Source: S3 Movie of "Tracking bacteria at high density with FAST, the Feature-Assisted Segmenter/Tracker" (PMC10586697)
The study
The authors present software that segments and tracks individual bacteria in densely packed monolayers, and test it on simulated and real imaging data. One test re-analyses published films of the Type 6 Secretion System (T6SS), a contractile molecular spear that injects toxins into neighbouring cells.

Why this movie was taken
It illustrates automated detection of T6SS firing in Pseudomonas aeruginosa. In the source data, P. aeruginosa carries TssB-mNeongreen, labelling the T6SS sheath, and is mixed with Vibrio cholerae (VipA-mCherry). The V. cholerae strain shown (wild type or T6SS-inactive) is not stated. Single greyscale panel, captioned as GFP intensity, although the frames also resemble phase contrast. Red circles are software overlays on P. aeruginosa cells flagged as firing, from brief rises in the spread of pixel intensity within a cell; they are centred on the cell and scaled to its length. Printed clock 00:00 to 03:00 (3 min); 91 frames, so about 2 s apart if evenly spaced. Scale bar 5 µm.

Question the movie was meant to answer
Where and when are T6SS firing events detected in individual cells of the monolayer?

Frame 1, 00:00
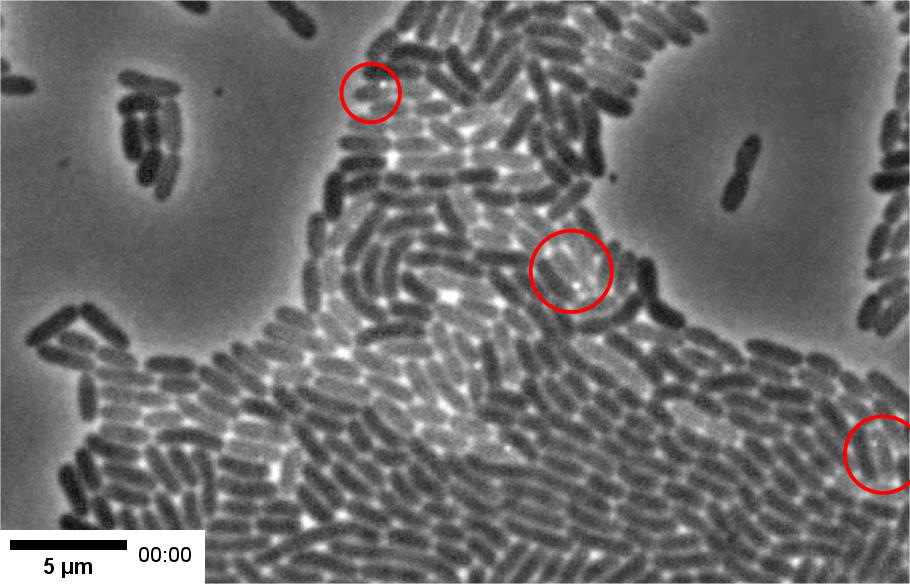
Two bacterial species are packed side by side in a monolayer, where a contact-dependent weapon can reach its targets. In *P. aeruginosa*, TssB and TssC polymerise into a cytoplasmic sheath around an Hcp tube, anchored to the envelope by a baseplate and membrane complex. From other work, the sheath contracts within milliseconds and drives the toxin-tipped tube outward; ClpV then recycles its subunits over tens of seconds. *V. cholerae* typically fires without needing to be provoked, whereas *P. aeruginosa* often assembles its apparatus where its envelope has been hit, so retaliation depends on the neighbour. Tracking will test when and in which cells TssB gathers into a sheath; at about 2 s per frame, contraction itself is too fast to follow.

At the start, the rods are mostly intact and tightly touching, and a few pinched cells suggest ongoing division. Paler and darker rods intermingle in the neck of the colony, while darker ones dominate much of the lower sheet. The paler rods are probably *P. aeruginosa* with diffuse TssB-mNeongreen, though phase density could also separate them. Three cells are already flagged, with compact bright spots in or beside them, consistent with assembled sheaths. Bright gaps between cells look similar, so one frame cannot prove firing.

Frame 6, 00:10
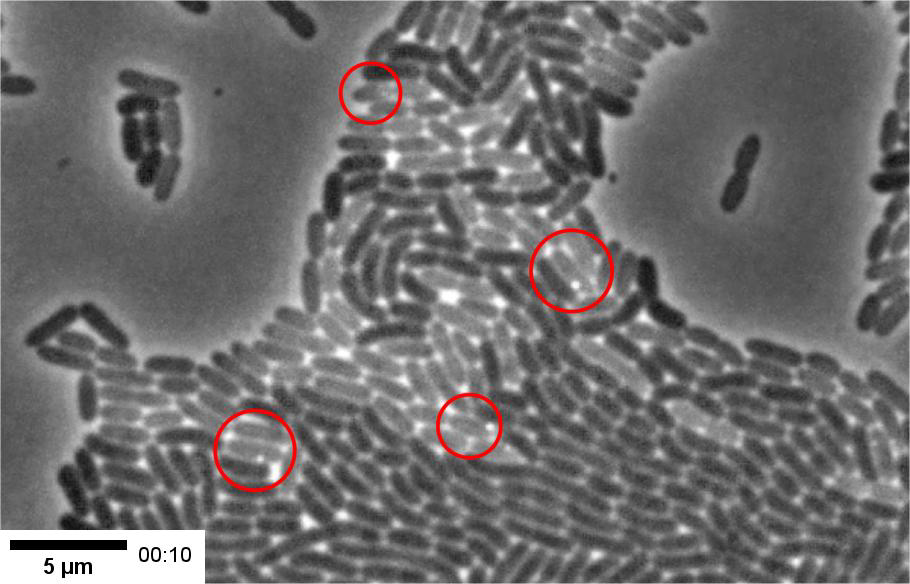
Individual *P. aeruginosa* cells are gathering TssB into sheaths and losing it again one at a time rather than as a population. By 00:02-00:04 a pale rod at the border of the central pale patch has gained a compact bright focus at one end, and the focus stays put through 00:10. At about 00:08-00:10 a small spot also emerges at the edge of a pale stack bordering darker rods, and a cell there is flagged. Foci appearing inside touching, immobile cells are better explained by local TssB assembly than by changing gaps, and flags recurring on pale rods support their being *P. aeruginosa*.

Persistence varies: the cell in the right-hand part of the neck keeps its focus throughout. The upper-left rod's focus fades steadily from 00:00 and is back to background by 00:10 although still flagged, and the right-edge rod's focus is fading by 00:10, its flag already gone, probably as ClpV disassembles both sheaths. Both new sites lie near darker rods, which fits retaliation but does not show who struck first. No neighbour visibly rounds or lyses.

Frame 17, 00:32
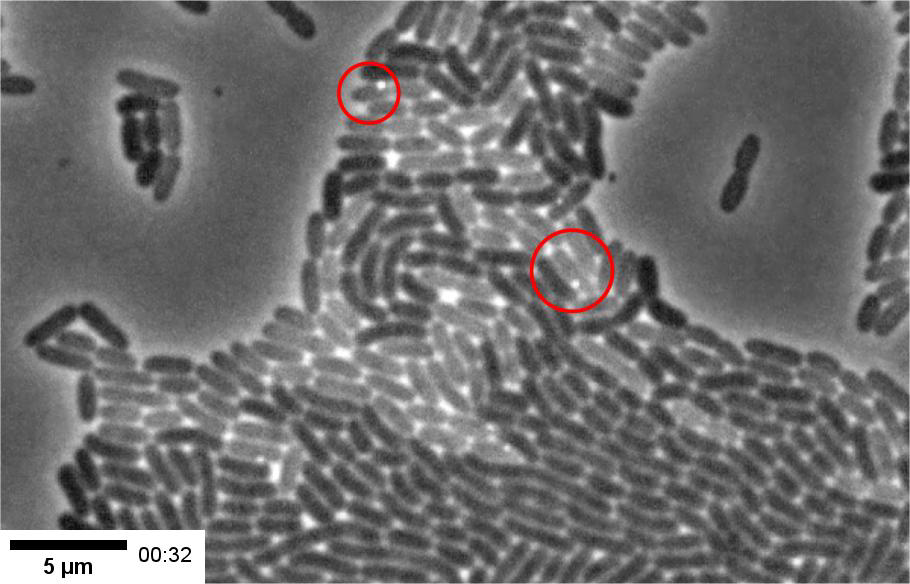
Single *P. aeruginosa* cells are cycling their T6SS, losing one sheath and building another at the same spot. The upper-left rod shows this best: its site stays at background from about 00:10 to 00:18, then a TssB focus returns there at 00:20, is bright within about 4-6 s and persists to 00:32. In the right-hand part of the neck, the rod's focus loses only about a third of its brightness by 00:28 and recovers at the same end by 00:32. That could be partial ClpV disassembly with regrowth, or a new sheath overlapping the remains of the old one. Its neighbours stay put and sharp, so movement or refocusing is less likely.

The rod at the lower tip of the central pale patch brightens a focus near its end from about 00:14 and holds it to 00:32 without being flagged. The lower-left cell also keeps its focus when its flag lapses at 00:32. At the right edge, the flag at 00:14-00:20 lies on the rod beside the one flagged at first, as a focus appears where the two meet.

Reuse of one site fits other work, in which *P. aeruginosa* cells reassemble sheaths several times at one location (PMC7589516, PMC6657622) under PpkA-Fha1 signalling, but no attacker or lysing neighbour is visible here.

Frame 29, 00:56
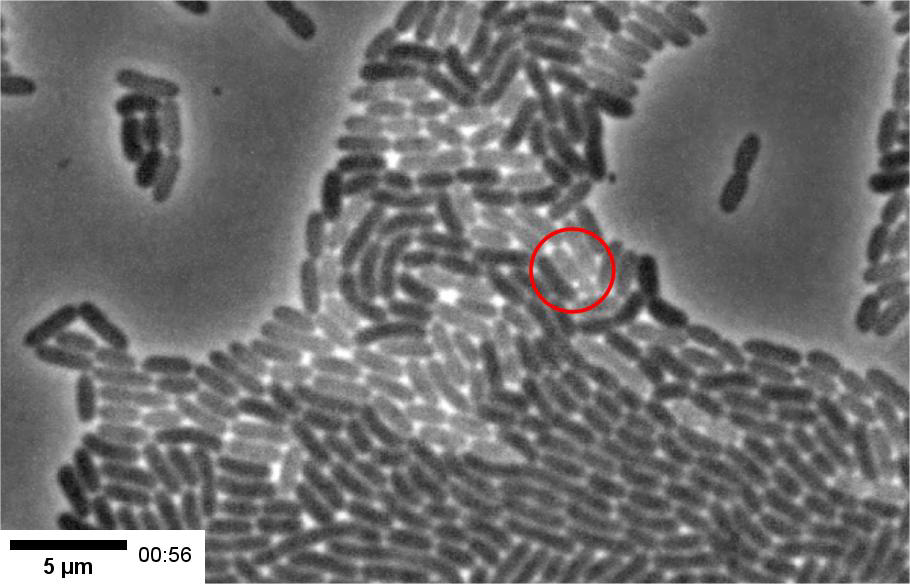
Two *P. aeruginosa* cells end a T6SS sheath cycle at nearly the same time, each returning to diffuse TssB. The upper-left rod keeps the focus it gained at 00:20 until about 00:46 and has lost most of it by 00:48, so its visible assembly lasted roughly 26 s. In the lower-left pale stack, the focus beside the darker rods has been present continuously since about 00:08. It brightens slightly at 00:36-00:40, drops at 00:46-00:48 and is gone by about 00:54. Its sheath signal therefore lasted about 40 s, longer than the intermittent flag suggests, and the slight brightening could be growth or a second sheath overlapping the first.

The unflagged focus at the lower tip of the pale patch also fades, from about 00:34. The rod in the right-hand part of the neck stays flagged and bright to about 00:50, then begins to dim. ClpV-driven recycling after contraction would explain these losses, though contraction itself is not resolved. The packing barely shifts and no neighbour visibly rounds or lyses, so the movie shows sheath turnover but not whether toxin was delivered.

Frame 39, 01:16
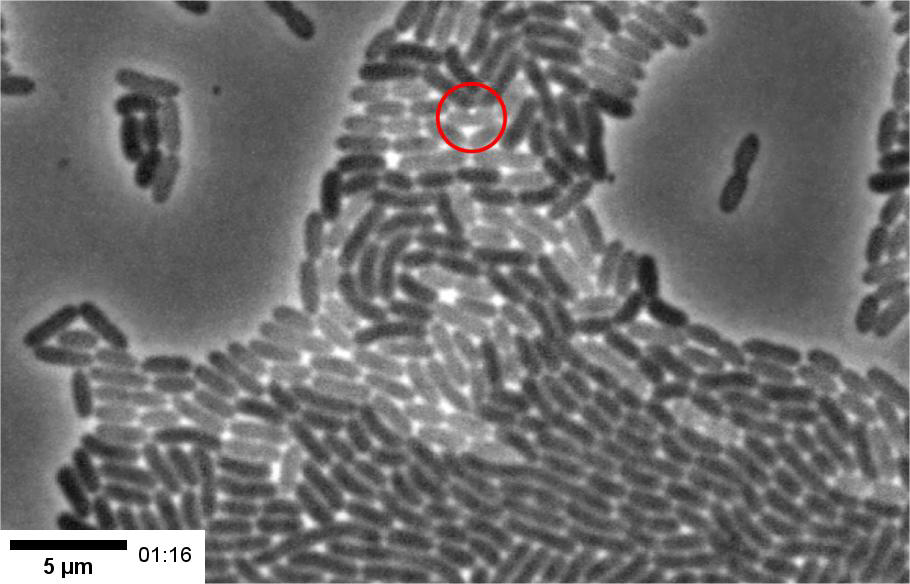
*P. aeruginosa* firing activity passes from one cell to another, with the new assembly starting before the old one is gone. The rod in the right-hand part of the neck gradually loses its TssB focus: it dims from about 00:50, remains as a smaller spot to about 01:06 and is at background by about 01:18, a loss of nearly 30 s that fits gradual ClpV disassembly.

Meanwhile a short pale rod in the upper patch gains a sharp focus near mid-length at 01:02, on the side facing darker rods. It is flagged at 01:04 and from 01:08, peaks near 01:10 and is slightly weaker by 01:16. The bright gap just below stays constant, so this is probably local TssB assembly. A lateral site facing presumed *V. cholerae* fits a response to contact from that side, but no attack is visible, and the adjacent dark rods remain intact.

The lower-left rod also regains a small, unflagged focus at its earlier site at 01:10-01:16, and a long pale rod among darker cells begins to brighten at one end. Sheaths therefore assemble between and without flags.

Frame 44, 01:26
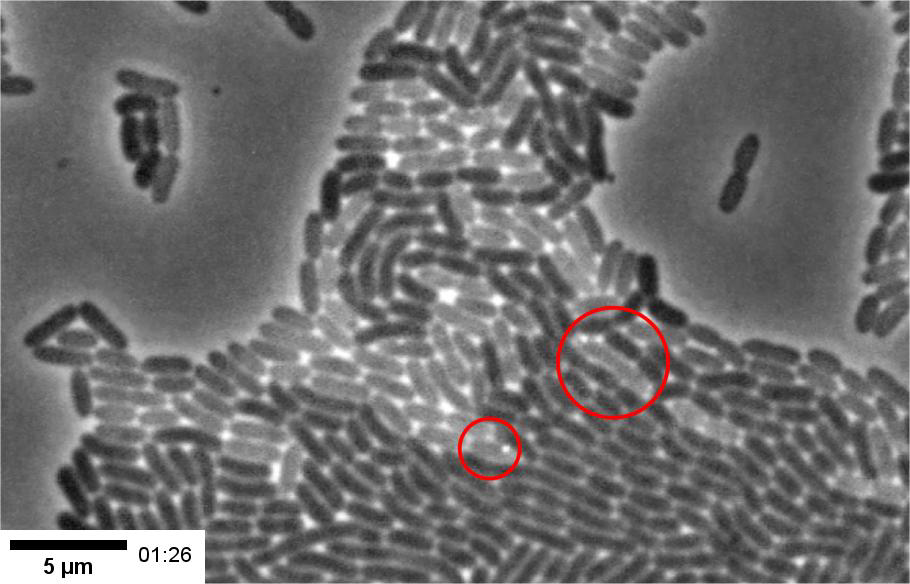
The *P. aeruginosa* rod at the lower tip of the central pale patch concentrates TssB into a sheath again, within seconds and at the site it used in the first 40 s. It shows no distinct focus at 01:18, a point near its end at 01:20, and a sharp, bright one by 01:24-01:26, flagged only from 01:24. A stepwise rise at a fixed spot fits subunits polymerising from an anchored baseplate. Contraction could also sharpen the signal by packing the sheath more densely, but that cannot be separated here. The site borders darker rods, as expected if contact with presumed *V. cholerae* prompts assembly, though they stay intact.

The short rod in the upper patch loses its flag by 01:18, but its focus fades gradually and is a faint remnant by 01:24-01:26. Its visible assembly therefore lasted about 22-24 s, close to the upper-left rod's 26 s.

The long pale rod among darker cells is flagged at 01:18-01:22 and 01:26. A bright point has risen at its end, beside a gap of constant brightness, so a sheath there is likely. Another rod, flagged at 01:24, carries a faint point along the side facing a dark rod, a weaker case.

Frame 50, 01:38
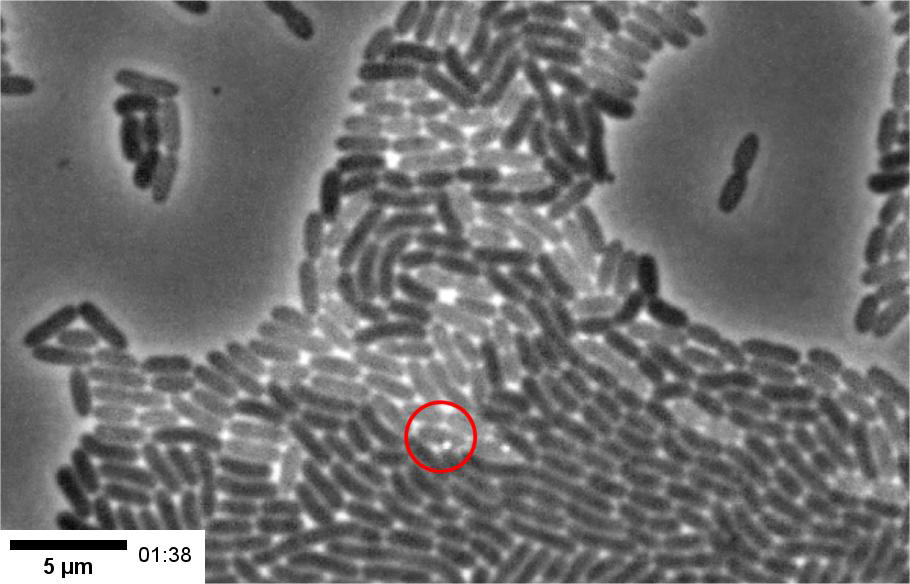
Two neighbouring *P. aeruginosa* cells now hold bright TssB sheaths at the same time, the second assembling while the first persists. The rod at the lower tip of the pale patch keeps its focus at nearly full brightness through 01:38, about 18 s after it appeared, although its flag has just lapsed. The lapse therefore does not mark the end of the sheath. The pale rod beside it gains a point at 01:32-01:34, which strengthens at the same place by 01:36-01:38, again reaching full brightness within about 4-6 s.

Sister cells can trade T6SS strikes ("duelling") in other *P. aeruginosa* work (PMC11323562), but these foci do not face each other. The first lies at the far end of its cell, the second along the side bordering darker rods, so separate responses to those rods seem likelier, though unproven. The darker neighbours stay intact.

The long rod's flag persists to 01:34, and the bright point at its end stays steady until about then before starting to dim, so a sheath there remains likely, though an adjoining bright gap blurs its outline.

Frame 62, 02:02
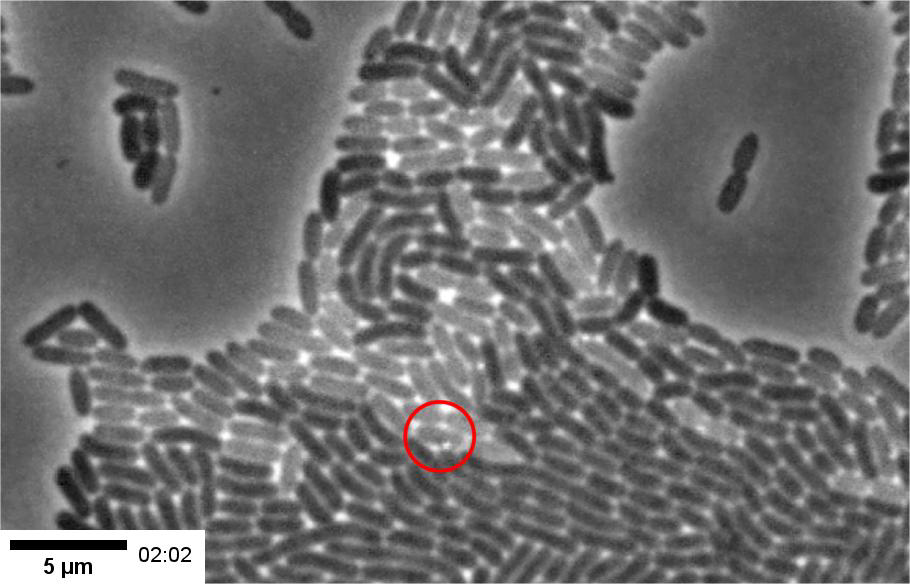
The two neighbouring *P. aeruginosa* cells lose their sheaths in the order they built them, each fairly abruptly. The rod at the lower tip of the pale patch keeps a bright TssB focus to about 01:42-01:44 and has lost most of it by 01:46, a visible lifetime of about 24-26 s. The rod beside it holds a strong, fixed focus until about 02:00; by 02:02 that focus is distinctly dimmer, though still flagged, about 28-30 s after it appeared. A long plateau with most of the tip rod's loss inside about 4 s contrasts with the slow fade in the neck rod. Rapid disassembly after contraction is possible, as is movement of the sheath out of focus.

Other pale rods are active with little or no flagging. A rod higher in the patch, touching a dark cell, brightens a point near one end from about 01:42 and still holds it at 02:02, though flagged only at 01:50. The short rod in the upper patch rebuilds a smaller focus at its earlier site from about 01:38, and the upper-left rod shows a faint one at its old site at 01:48-01:52. Activity clusters where pale and dark cells meet, as local provocation would predict, but the dark cells show no rounding or lysis.

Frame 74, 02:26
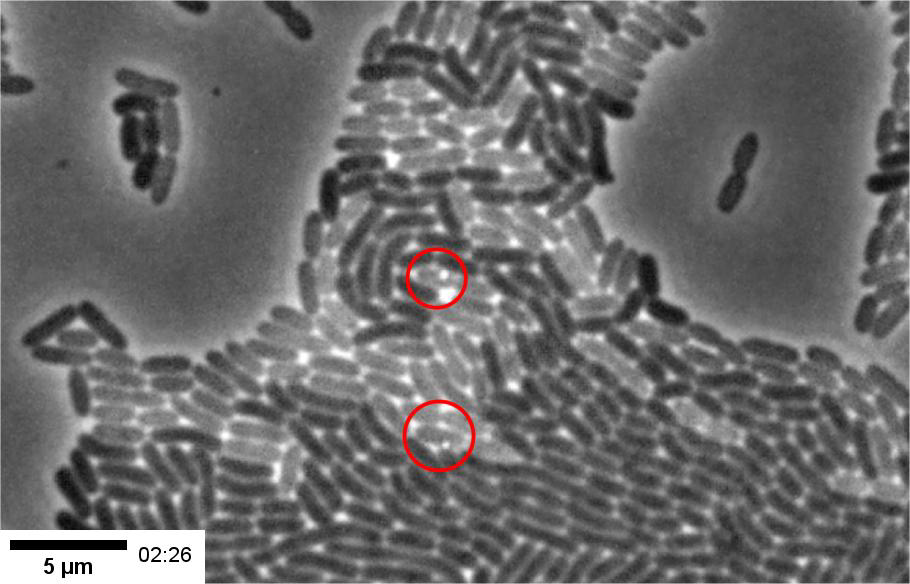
Two *P. aeruginosa* cells assemble T6SS sheaths after a lull in flags that hides continuing turnover. The rod along the lower border of the pale patch loses its TssB focus by 02:04, ending a visible cycle of about 30 s, and no cell is flagged from 02:04 to 02:20. Within that time, a short pale rod at the top of the central pale patch, against the curved stack of dark rods, holds a faint focus at 02:06-02:16 and nearly loses it by 02:20. At 02:22 a much brighter focus appears at the same spot in a single 2 s step, and it strengthens to 02:26. The large bright gap beside it hardly changes, so this is probably new polymerisation, with denser packing on contraction a possible contribution. The rod that used its side in the upper patch, a different cell, lets its second, weaker focus go by about 02:12-02:14.

The lower-border rod regains a small focus at its previous site from about 02:16 and is flagged at 02:24-02:26.

Local reuse thus recurs after pauses of a few seconds to about 12 s, so the site may stay primed by a retained membrane complex or by renewed contact from the same neighbour. These frames cannot separate the two. The dark cells beside both rods remain intact, so repeated assembly still shows no visible killing.

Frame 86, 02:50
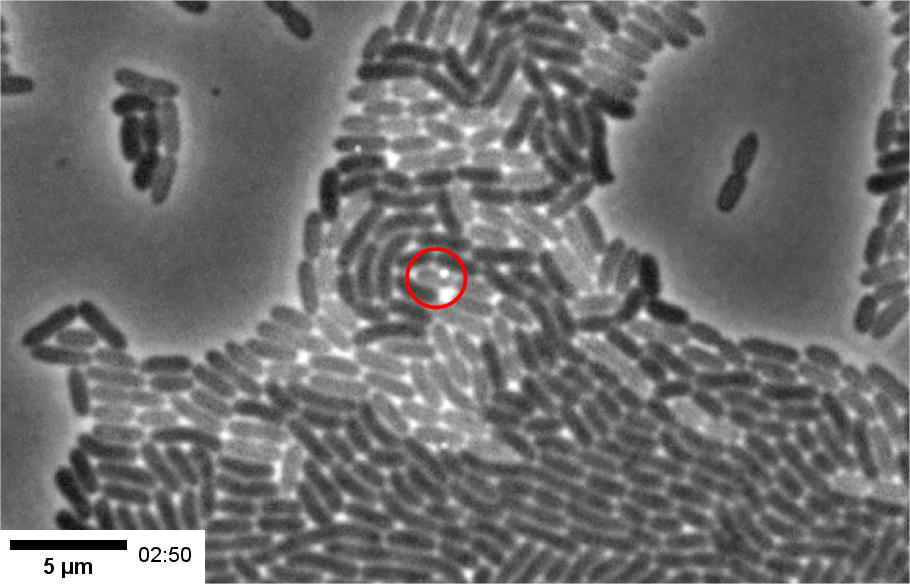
Two *P. aeruginosa* rods in the central pale patch now hold sheaths of different strength. The short rod against the curved stack of dark rods keeps a bright TssB focus at a fixed spot and is flagged throughout to 02:50. This sheath has therefore lasted at least 28 s, against roughly 10-12 s for the faint one it replaced, so both size and lifetime may vary within one cell. It may be a sheath still waiting to contract, slow ClpV disassembly, or successive sheaths overlapping at one site; a single unresolved focus cannot distinguish these.

The rod along the lower border loses its flag by 02:32 and its focus dims somewhat, but the point remains visible at the same place through 02:50. Some TssB has probably returned to the cytoplasm while part of the assembly stays, so here again the flag ends before the sheath does.

A third site starts at the colony's upper-left edge: a darker rod gains a tiny point at 02:46 that is sharp by 02:48-02:50, still unflagged. Its rise within about 4 s at a fixed place is probably new sheath assembly. The bordering dark cells remain intact.

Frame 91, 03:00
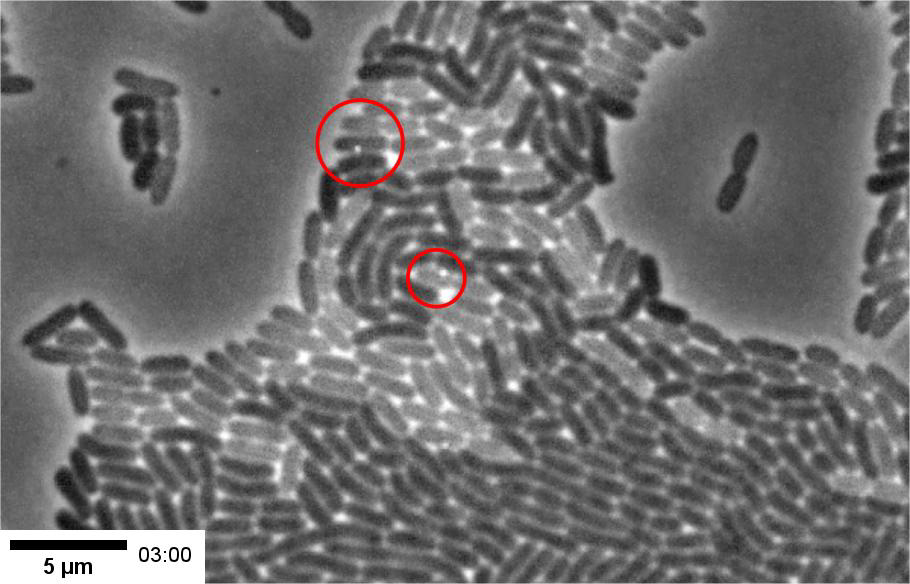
The new T6SS sheath near the colony's upper-left edge persists as the short rod against the curved stack begins to let its own go. The tiny point that appeared at 02:46 stays fixed and distinct, and its cell is flagged from 02:52 through 03:00, so it is probably a small TssB assembly held at an envelope anchor. The short rod keeps a bright focus to about 02:54, then dims modestly while still flagged at 03:00. Its strong sheath has therefore been visible for about 38 s and has not ended, and gradual ClpV disassembly would explain the decline.

The newly flagged cell is a darker rod, with the focus along the side touching another dark rod. If the focus is a TssB sheath, paleness is not a reliable sign of *P. aeruginosa*, and some dark neighbours may be sister cells rather than *V. cholerae* targets. The movie ends with sparse, unsynchronised sheath turnover and no visible rounding or lysis, leaving provocation and killing unproven.

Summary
*P. aeruginosa* polymerises TssB into an envelope-anchored sheath. From other work, the sheath contracts within milliseconds to drive out a toxin-tipped tube, and ClpV then recycles its subunits. In this monolayer, single cells made bright foci in an unsynchronised way, with no more than four flagged at once.

The rod in the right-hand part of the neck was active from 00:00, dimmed by about a third near 00:28, recovered by 00:32 and faded between 00:50 and 01:18. The upper-left rod lost a first focus by 00:10 and held a second from 00:20 to about 00:46. The lower-left rod kept one from 00:08 to about 00:46. A rod in the upper patch had a focus from 01:02 to about 01:24 and a weaker one at about 01:38-02:10. At the pale patch's lower border, the tip rod had a sheath from 01:20 to about 01:44, having used the same site in the first 40 s, and its neighbour from about 01:34 to 02:02, again from 02:16. A different short rod, against the curved stack of dark cells, had a faint focus at 02:06-02:16 and a strong one from 02:22 to 03:00. A darker rod near the upper-left edge gained a focus at 02:46.

Many foci rose within about 4-6 s. Some then faded over tens of seconds, while others held a plateau and dropped within about 4-6 s. No neighbour visibly rounded or lysed.

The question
Partly. The movie clearly shows where and when the software flags cells: scattered individuals, often pale rods bordering darker ones, with no flags at 01:00-01:02, 01:06 and 02:04-02:20. The best-supported detections have a fixed focus that appears and later disappears, as at 00:20-00:48 in the upper-left rod and 01:20-01:46 at the lower tip.

Flags do not equal firing. They mark sheath presence or turnover, and contraction is too fast to see at about 2 s per frame. They also miss activity: the tip rod's first focus, the upper-patch rod's second and a returning focus in the lower-left rod were never flagged, and several foci outlasted their flags. The long rod flagged at 01:18-01:34 did have a bright point at its end, beside a steady gap, so it is a plausible detection. Target identity and toxin delivery remain unresolved.

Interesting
First, several cells reassembled a focus at its earlier site: after about 10 s in the upper-left rod, about 12 s in the lower-border rod and some 15 s in the upper-patch rod, longer in the tip and lower-left rods. With the same labelled species pair, other work found *P. aeruginosa* firing repeatedly, a median of twice per site in 5 min (PMC7589516). A retained membrane complex or renewed contact could explain this. I am confident of the reuse, but not of its cause. Labelling TssJLM or TssK alongside TssB, with and without Fha1 or PpkA, would test it.

Second, two successive foci in one cell differed greatly: in the short rod against the curved stack, a faint one of about 10-12 s was followed by a strong one of at least 38 s. Delayed contraction, slow disassembly or overlapping sheaths could each do this. Confidence is moderate, because one unresolved spot was followed. Faster imaging with labelled ClpV would separate them.

Third, foci often lay beside darker rods, yet those rods stayed intact. This could mean resistance, slow killing, missed shots or sister cells, since a darker rod itself made a focus. Confidence is low. Species-specific fluorescence, longer imaging with a lysis dye, and matched T6SS-active and inactive neighbours would test provocation and killing.

